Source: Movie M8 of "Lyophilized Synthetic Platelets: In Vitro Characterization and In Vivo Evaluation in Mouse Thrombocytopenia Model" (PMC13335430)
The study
The authors freeze-dry liposome nanoparticles carrying three peptides designed to bind von Willebrand factor (VWF), collagen and activated platelets, and test the reconstituted product (Lyo-SP) in human plasma, human blood and mice.

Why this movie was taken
It is one of a set of four plasma conditions (normal platelet-rich plasma; thrombocytopenic plasma, TCP; TCP + fresh particles, SP; TCP + Lyo-SP). This one should be TCP + Lyo-SP; the frames alone cannot separate it from TCP + SP. Human plasma with 20,000 platelets/µL (normal condition: 200,000/µL), added soluble VWF and Lyo-SP (1:1000 platelet-to-particle ratio) flows through a collagen-coated BioFlux microchannel at 60 dyn/cm². Green: platelets (Calcein AM). Red: Cy5-labelled particles. Single panel, fluorescence microscopy. Runs lasted 10 min; the frame interval, scale and flow direction are not given, and no clock is visible in the frames supplied.

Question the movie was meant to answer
What do platelets and particles do on the collagen-coated surface over time under flow, and where are the two signals relative to each other?

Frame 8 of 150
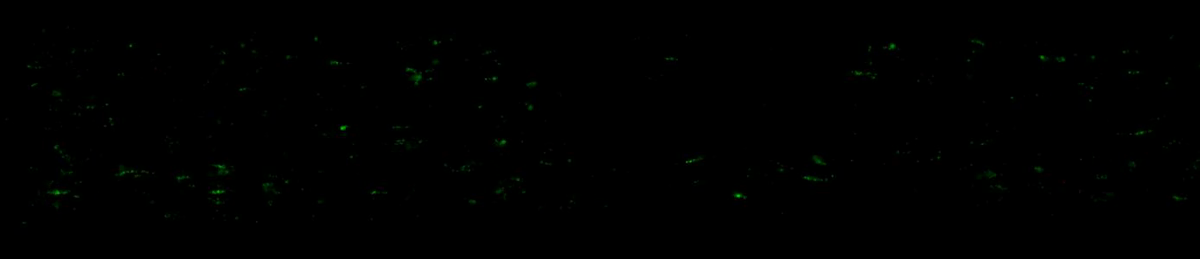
Platelets must catch a collagen-coated wall here under high, arterial-type shear, where direct collagen binding alone is usually too slow. In other work, soluble VWF binds collagen and stretches under flow, exposing the A1 domain. Platelet GPIbα then tethers briefly to A1, collagen engages GPVI and α2β1, and activated αIIbβ3 holds the platelet firmly and links it to its neighbours. With a tenth of the normal platelet count, fewer platelets reach the wall and fewer find a partner. Lyo-SP carries peptides for VWF, collagen and activated platelets, so it could bridge these parts; the test is whether particles gather where platelets do and help aggregates grow.

At this early point platelets are already at the surface, as Calcein-positive singles, pairs and small clusters with much bare surface between them. Several clusters are elongated along the channel, as expected if platelets attach in line with flow, though one frame cannot separate bound platelets from passing ones. A mid-channel stretch is nearly empty, perhaps from uneven collagen or VWF. Cy5 particle signal is scarce and near the detection limit, and its faint patches beside platelets may be compression, so co-localisation cannot yet be claimed.

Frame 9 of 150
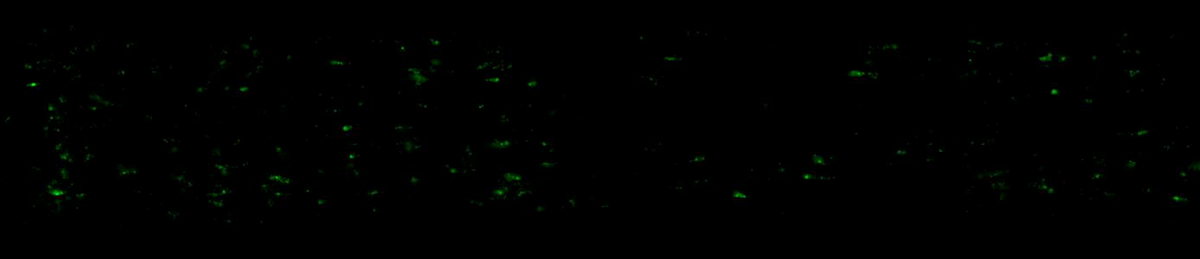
Platelets are now arriving across the whole channel faster than they leave. Total Calcein signal rises by about 70% in this one step, and new platelet spots outnumber those that disappear roughly four to one. Near one end of the channel, the elongated cluster from the last frame keeps its place and becomes brighter and thicker, so it was bound rather than passing. Many new spots line up across the channel beside it. A neighbouring cluster also stays put but does not brighten, and the new spots sit on wall that was bare, so recruitment rather than a brighter exposure explains most of the gain.

A minority of faint single platelets, meanwhile, have gone or have no clear match. That would fit short-lived GPIbα–VWF tethers, with platelets in clusters probably held longer by collagen receptors and αIIbβ3, but cells passing through or shifting focus could look the same.

The sparse mid-channel stretch gains least, which favours a less adhesive surface there over chance. No distinct Cy5 signal accompanies the brighter cluster, so a particle contribution is still unproven.

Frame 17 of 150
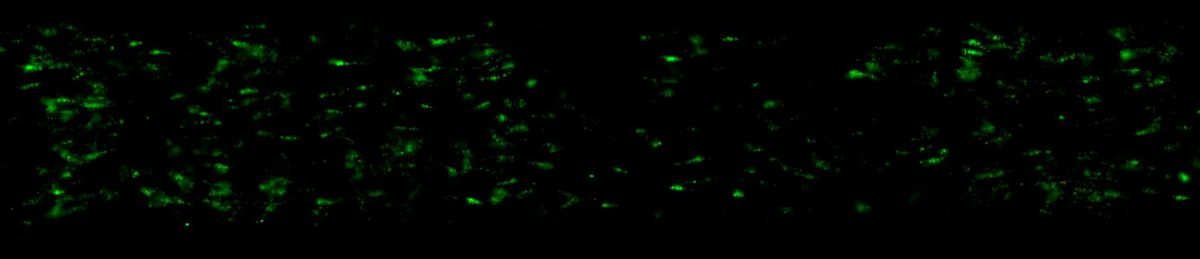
Platelet recruitment now clearly outpaces loss. Calcein signal climbs by a similar amount in nearly every frame, about five-fold in all, and small dots near one end become broad clusters with strings along the channel. Very little early cover is lost. About a quarter of the new cover lies against platelets already held, several times more than chance would give, so an anchor is a better capture site than bare collagen. Probably the first activated platelets present VWF and fibrinogen through αIIbβ3 and release ADP and thromboxane. Most new platelets still land on open wall, as expected while free collagen and VWF are plentiful. Strings shift and change length between frames, suggesting some platelets hang on loosely, perhaps by stretched VWF.

Growth still favours certain bands across the channel. The sparse mid-channel stretch gains a few clusters, so it is less adhesive or less supplied, not inert.

About three faint Cy5 specks reappear at the same places among platelets near the opposite end, so the first Lyo-SP is probably already held there. So few sites cannot account for growth over the whole channel.

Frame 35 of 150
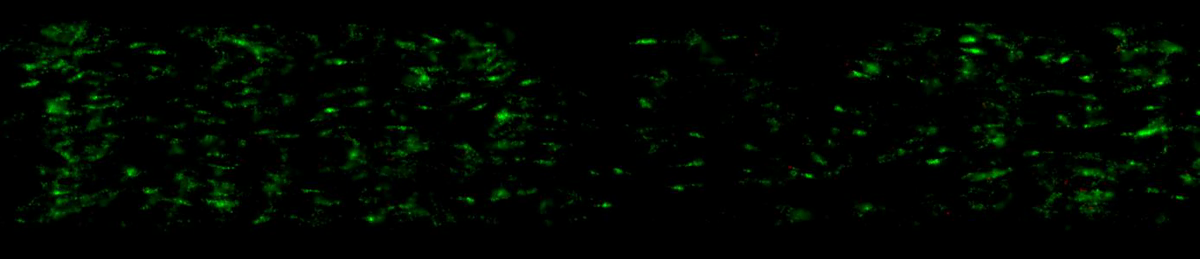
Platelets now mostly build on sites they already hold, and the aggregates remodel as they grow. Near the end opposite the early cluster, one elongated aggregate thickens, brightens and keeps a thin string of platelets along the channel. Close by, a compact bright cluster dims and becomes diffuse while platelets persist beside it. Because neighbours brighten meanwhile, general bleaching is unlikely; shear probably strips or rearranges loosely held platelets, though lost Calcein or a focus shift could contribute. Net gain slows steadily and has almost stopped by the end of the interval, perhaps because favourable sites are filling and few platelets arrive. The sparse mid-channel stretch stays sparse, so adhesion still follows the surface pattern.

Lyo-SP is now held at more places. The Cy5 specks in the platelet-rich patch near that same end are clearer in the same positions, and new fixed spots appear elsewhere, including one at the edge of the sparse stretch late on. There are now a few tens of such sites. Most growing aggregates still lack detectable Cy5, so particles cannot be credited with driving growth.

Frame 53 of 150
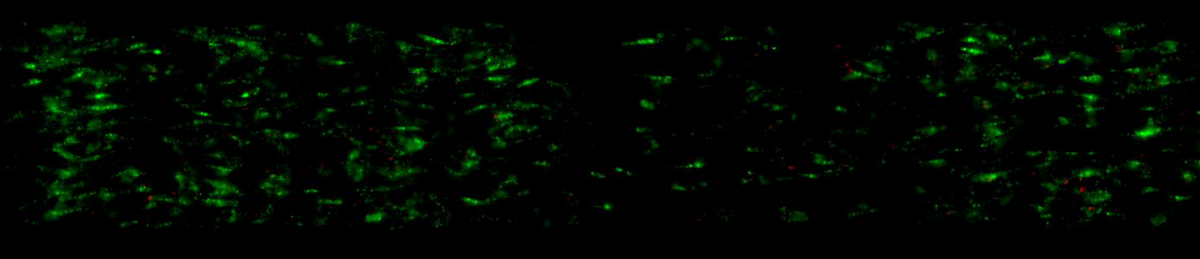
Lyo-SP particles are now being held at the wall, while platelet cover grows little and mainly rearranges. One Cy5 spot beside a platelet string at the edge of the sparse stretch stays in place throughout, so it is bound rather than passing. A second group builds up alongside a nearby platelet cluster, and the particle-bearing patch at the far end gains brighter spots.

Most spots lie beside or between platelets rather than covering them. Particles may bind activated platelets at aggregate margins, or VWF and collagen next to them; these frames cannot tell which. The densest platelet bands carry only scattered Cy5, and many aggregates were established before particles became detectable, so Lyo-SP looks more like a late addition than the visible starter, though undetected particles could have acted earlier.

Near the first end, a broad aggregate dims while neighbouring strings fill in and brighten into compact bars, consistent with local loss alongside new capture or tightening through αIIbβ3.

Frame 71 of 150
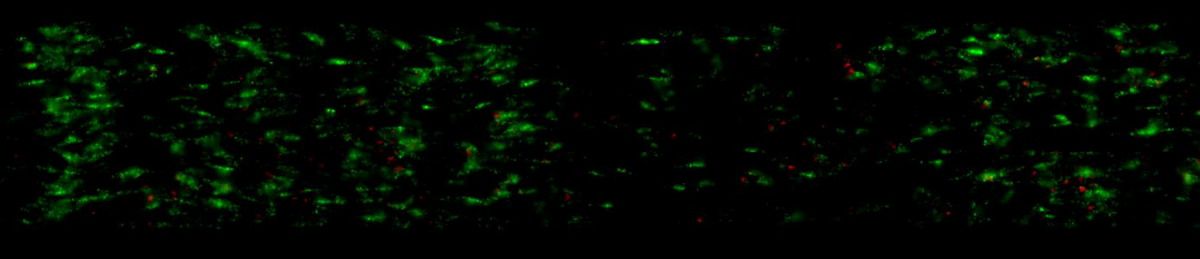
Lyo-SP is now accumulating faster than platelets, and platelet growth has quietly resumed. Cy5 signal rises more than two-fold across the channel, and many spots hold position and brighten, as in the trio beside a platelet cluster at the edge of the sparse stretch and the patch near the far end. Gradual brightening in place suggests that each spot is many liposomes collecting at one capture site.

That site need not be a platelet aggregate. New fixed spots appear in the sparse stretch, some with little Calcein nearby, while the dense platelet band at the first end stays almost free of Cy5 apart from a cap on one small aggregate. Particles probably bind exposed VWF or collagen as well as activated platelets, although platelet remnants that have lost Calcein could also hold them.

Platelet cover rises by about an eighth after its pause, mostly beside platelets already held. In the dense band, the bars stay anchored while their outlines shift, which favours continued exchange or rearrangement rather than lasting tightening. The renewed growth begins as particles build up, but timing alone cannot show that particles cause it.

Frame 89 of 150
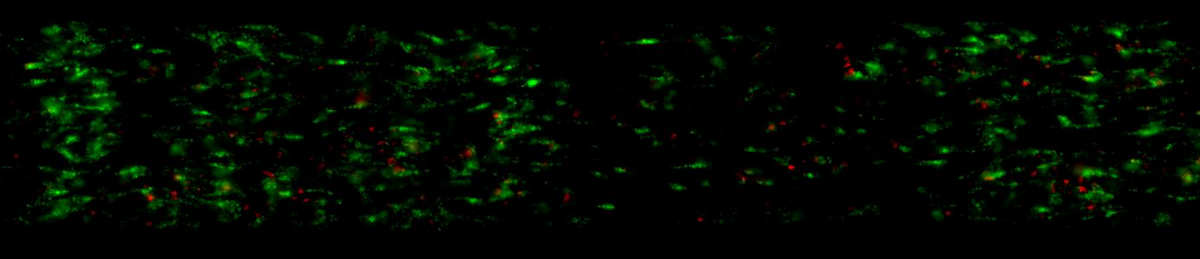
Lyo-SP is now building up on platelet aggregates as well as beside them. Several platelet clusters between the first end and the sparse stretch, and a few near the far end, develop broad Cy5 haze overlapping Calcein. One such patch appears partway through and then stays, so it is retained material. Its diffuse look could mean particles spread through the aggregate or lie above focus; overlap in a flat projection cannot prove direct platelet binding. Still, about a third of the Cy5 area now lies on platelets, twice what random placement would give. Activated αIIbβ3 or platelet-bound VWF are plausible attachment points.

Total Cy5 more than doubles again, through many new spots and through brightening of earlier ones. The trio at the edge of the sparse stretch brightens by about half, so capture is continuous rather than a single burst.

The dense band still carries little Cy5: the small aggregate keeps its particle cap, and a larger one now gains signal at one margin. Platelet bars there repeatedly merge and separate around the same anchors, which suggests flexing or minor exchange under shear. Platelet cover grows by about another eighth over the channel, so recruitment continues while particle accumulation outpaces it.

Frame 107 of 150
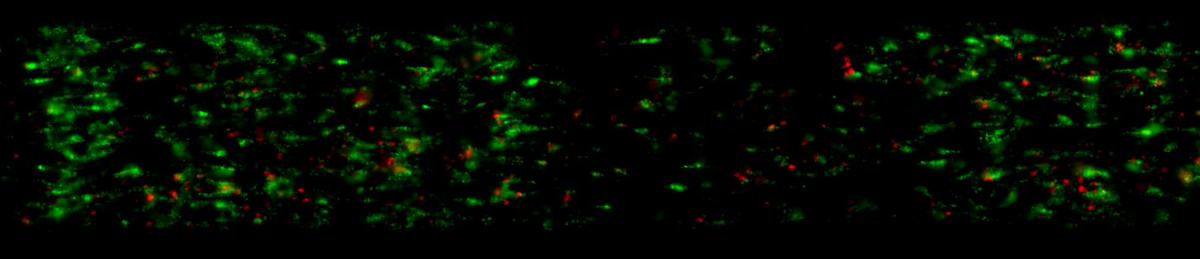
Platelets and Lyo-SP are now growing together. Platelet cover rises by about a sixth and Cy5 roughly doubles. Between the first end and the sparse stretch, one aggregate keeps its overlapping Calcein and Cy5 and becomes broader and brighter throughout the interval. Just beside it, a Cy5-rich patch gains overlapping Calcein and then keeps it, so platelets may be settling where particles already sit. Lyo-SP could bridge them through activated αIIbβ3 or VWF, but a neighbouring platelet string shifting over the patch would look the same.

Overlap is not universal. A nearby particle cap stays offset from its bright platelet edge, so particles may occupy one face of that aggregate, or material held next to it. An isolated Cy5 spot stays fixed without a platelet partner, so capture alone does not ensure platelet recruitment.

Elsewhere, platelet strings flicker and re-form around lasting anchors, but gains exceed losses. Most new cover lies against platelets already held, as expected if activated platelets recruit others. The dense band also thickens, although its Cy5 is only beginning to rise. Platelet growth is therefore not confined to places with visible particles.

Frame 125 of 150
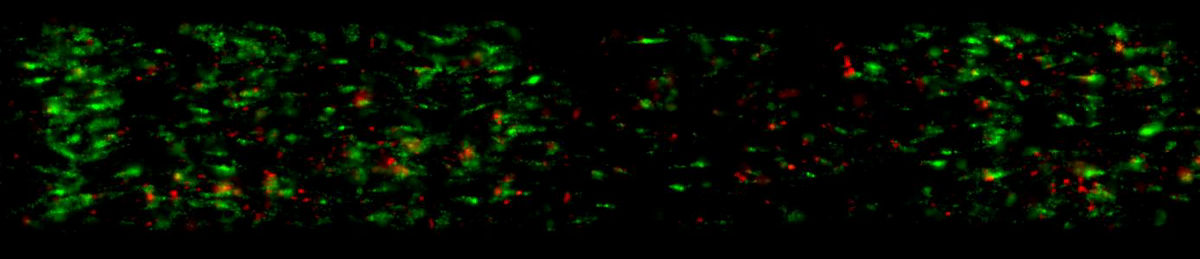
Lyo-SP keeps loading onto mixed aggregates while platelets keep thickening what they already hold. Platelet cover rises by about another sixth, and most of the new cover lies against existing platelets. Between the first end and the sparse stretch, two platelet clusters gain broader Cy5 that overlaps or interleaves with Calcein, building over several frames and then staying. This supports continued capture at established sites, probably through activated αIIbβ3 or bound VWF.

The dense band grows most, by about a quarter, and its neighbouring aggregates look more joined: a faint link strengthens between a V-shaped group and the cluster beside it, while the main anchors hold. Platelet–platelet bridging by VWF or fibrinogen could do this, although small shifts in shape continue. Lyo-SP is now reaching this band too. Its Cy5 more than doubles, with fixed beads at one aggregate's tip, several anchors loading at one margin and new spots elsewhere, though it remains low for so many platelets.

Diffuse Cy5 patches also appear and persist in the sparse stretch with little Calcein, so particles can be retained without a visible platelet partner, perhaps on VWF or collagen. Platelets have not visibly followed them there, which weakens the idea that captured particles generally recruit platelets.

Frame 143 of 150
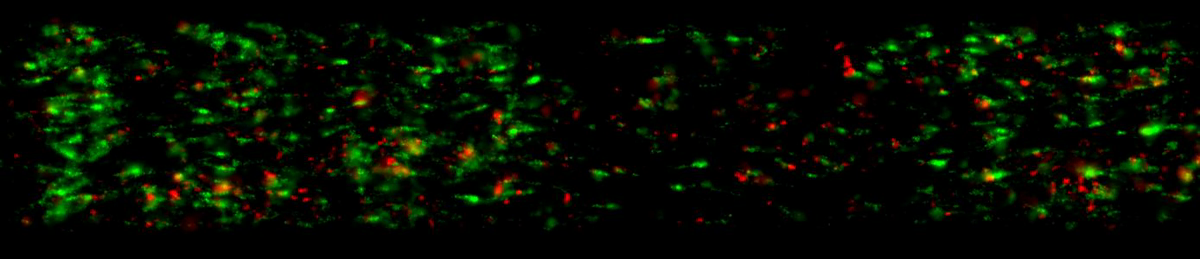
Mixed platelet–particle aggregates hold under continuous shear and are still growing. Platelet cover rises by about a tenth and Cy5 by about half. Between the first end and the sparse stretch, three such aggregates keep their places while their Calcein and Cy5 both brighten, as expected if many bonds share the load, probably collagen receptors, VWF and αIIbβ3. Lyo-SP adds both gradually and in jumps: Cy5 climbs steadily within one aggregate's Calcein-rich body, while a lower aggregate gains most of its new signal early in the interval and keeps it, perhaps as a clump arriving together. A diffuse Cy5 patch also strengthens early among far-end platelets and persists.

Isolated Cy5 spots stay fixed without gaining platelets, which further weakens general recruitment by captured particles. Nearby platelet strings split, brighten and fade, but new cover exceeds loss.

In the dense band, Cy5 more than doubles again, on anchors and between them, so its late start was a delay rather than exclusion. Platelet gain there is now modest, and the link I read as strengthening waxes and wanes, so stable joining was overstated.

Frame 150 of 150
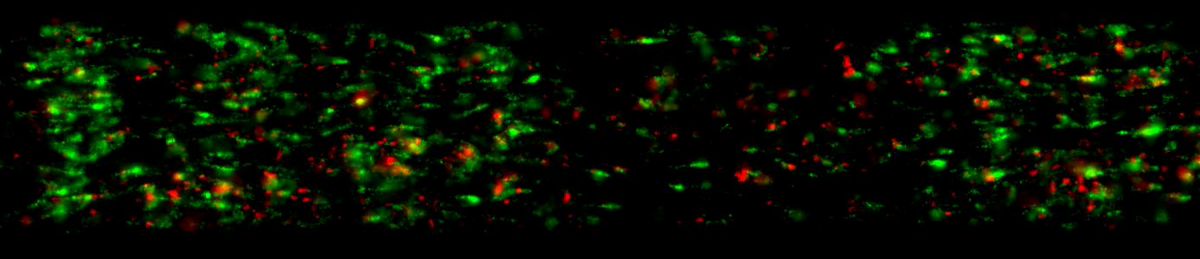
The system ends still building rather than at a plateau: platelet anchors hold against shear, platelet signal rises another few percent in these seven frames, and Cy5 rises by more than a tenth across the channel. In the sparse stretch, one particle group brightens by about a third in a single frame, then stays. Calcein there does not change and no platelets visibly follow, so this looks like a clump of Lyo-SP arriving together and being caught by VWF, collagen or particles already held there.

In the dense band, several anchors carry persistent, overlapping Cy5. Here and over the whole channel, about three quarters of the mixed aggregates carry their Cy5 toward the first end. Particle spots have stayed fixed on the wall, while the platelet pattern has shifted very slightly away from that end since mid-movie. Both would fit flow from the first end, with particles loading the upstream face and aggregates stretching or growing downstream, but flow direction is unknown and a small offset between channels could add to the asymmetry.

Overall, platelets came first, particles accumulated later, and platelet cover then doubled alongside them. In what should be the TCP-only movie, cover stays several-fold lower and levels off, so more recruitment with Lyo-SP is likely, though one run of each cannot prove it.

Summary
On collagen under high shear, bound VWF normally slows platelets through GPIbα, collagen receptors and αIIbβ3 then hold them, and activated platelets recruit others. Here platelets came first. At frame 8 they formed scattered singles and small clusters with almost no detectable Cy5. Recruitment surged through frame 17, slowed by frame 35 and paused until about frame 51. If the 150 frames span the 10 min run, the pause lasted from about 2.2 to 3.4 min.

Platelets then grew again, and their cover doubled from about 9% of the frame at frame 53 to 18% at frame 150, mostly beside platelets already held. Lyo-SP was first held at about three fixed sites by frame 17 and a few tens by frame 35. It was clearly retained by frame 53 (about 3.5 min), widespread by frame 71 (about 4.7 min), and still accumulating at frame 150, beside platelets, overlapping them and on sparsely covered wall. Neither signal reached a plateau. Related synthetic platelets bind VWF, collagen and active αIIbβ3 through three such peptides (PMC5814434); these frames do not identify which of them acts here.

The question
Largely answered. Platelets adhere early (frames 8–35), pause (frames 35–51), then resume growth around lasting anchors whose edges exchange or shift (frames 53–150). Particles are retained from frame 17 and accumulate mainly from frame 53. At the end about 40% of the Cy5 area lies on platelets, against about 26% expected by chance, and only about a tenth lies well away from any platelet. Retention under shear and a preference for platelet sites are therefore clear. Direct platelet binding is not, because this is a flat projection with possible offset between channels.

Enhanced recruitment is likely but not proven. In what should be the TCP-only movie (S6), cover is only about 3% at frame 35 and levels off near 4.7%, against about 8.5% and 17.6% here by the same measure. The likely TCP + SP movie (S7) ends near 18%, with the normal-platelet movie (S5) near 30%. These identities rest on file order, platelet density and the presence of Cy5; each condition is one run, and their display backgrounds differ. Cover was already higher than TCP-only at frame 17, when few particle sites were visible, so part of the gap may come from the channel or sample.

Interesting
1. Platelet growth pauses, then resumes as Cy5 builds up. The TCP + SP movie also gains platelets late, while TCP-only stops. Particles may bridge platelets or hold extra VWF, or more activated platelets may simply recruit more of both. I am confident of the second rise, not its cause. Test: replicate channels with and without Lyo-SP from one plasma pool, and add Lyo-SP only after the first surge.

2. Particle load does not follow platelet density. The dense band at the first end carries about twice the platelet signal of the region beside it but half the Cy5, and it loads late. Particles also sit preferentially toward the first end of aggregates. Exposed VWF or collagen, differences in platelet activation, or flow onto one face could explain this. I am fairly sure of the pattern in this one channel. Test: record flow direction, register the channels with beads, stain VWF, P-selectin and active αIIbβ3, and omit each peptide in turn.

3. Fixed particle spots gain no more platelets than comparable places without Cy5, although total cover rises. Any benefit may act across the surface, or captured Lyo-SP may need active platelets beside it. My confidence is moderate. Test: track single platelet arrivals at Cy5 spots against matched bare wall, at several platelet counts and with αIIbβ3 blocked.

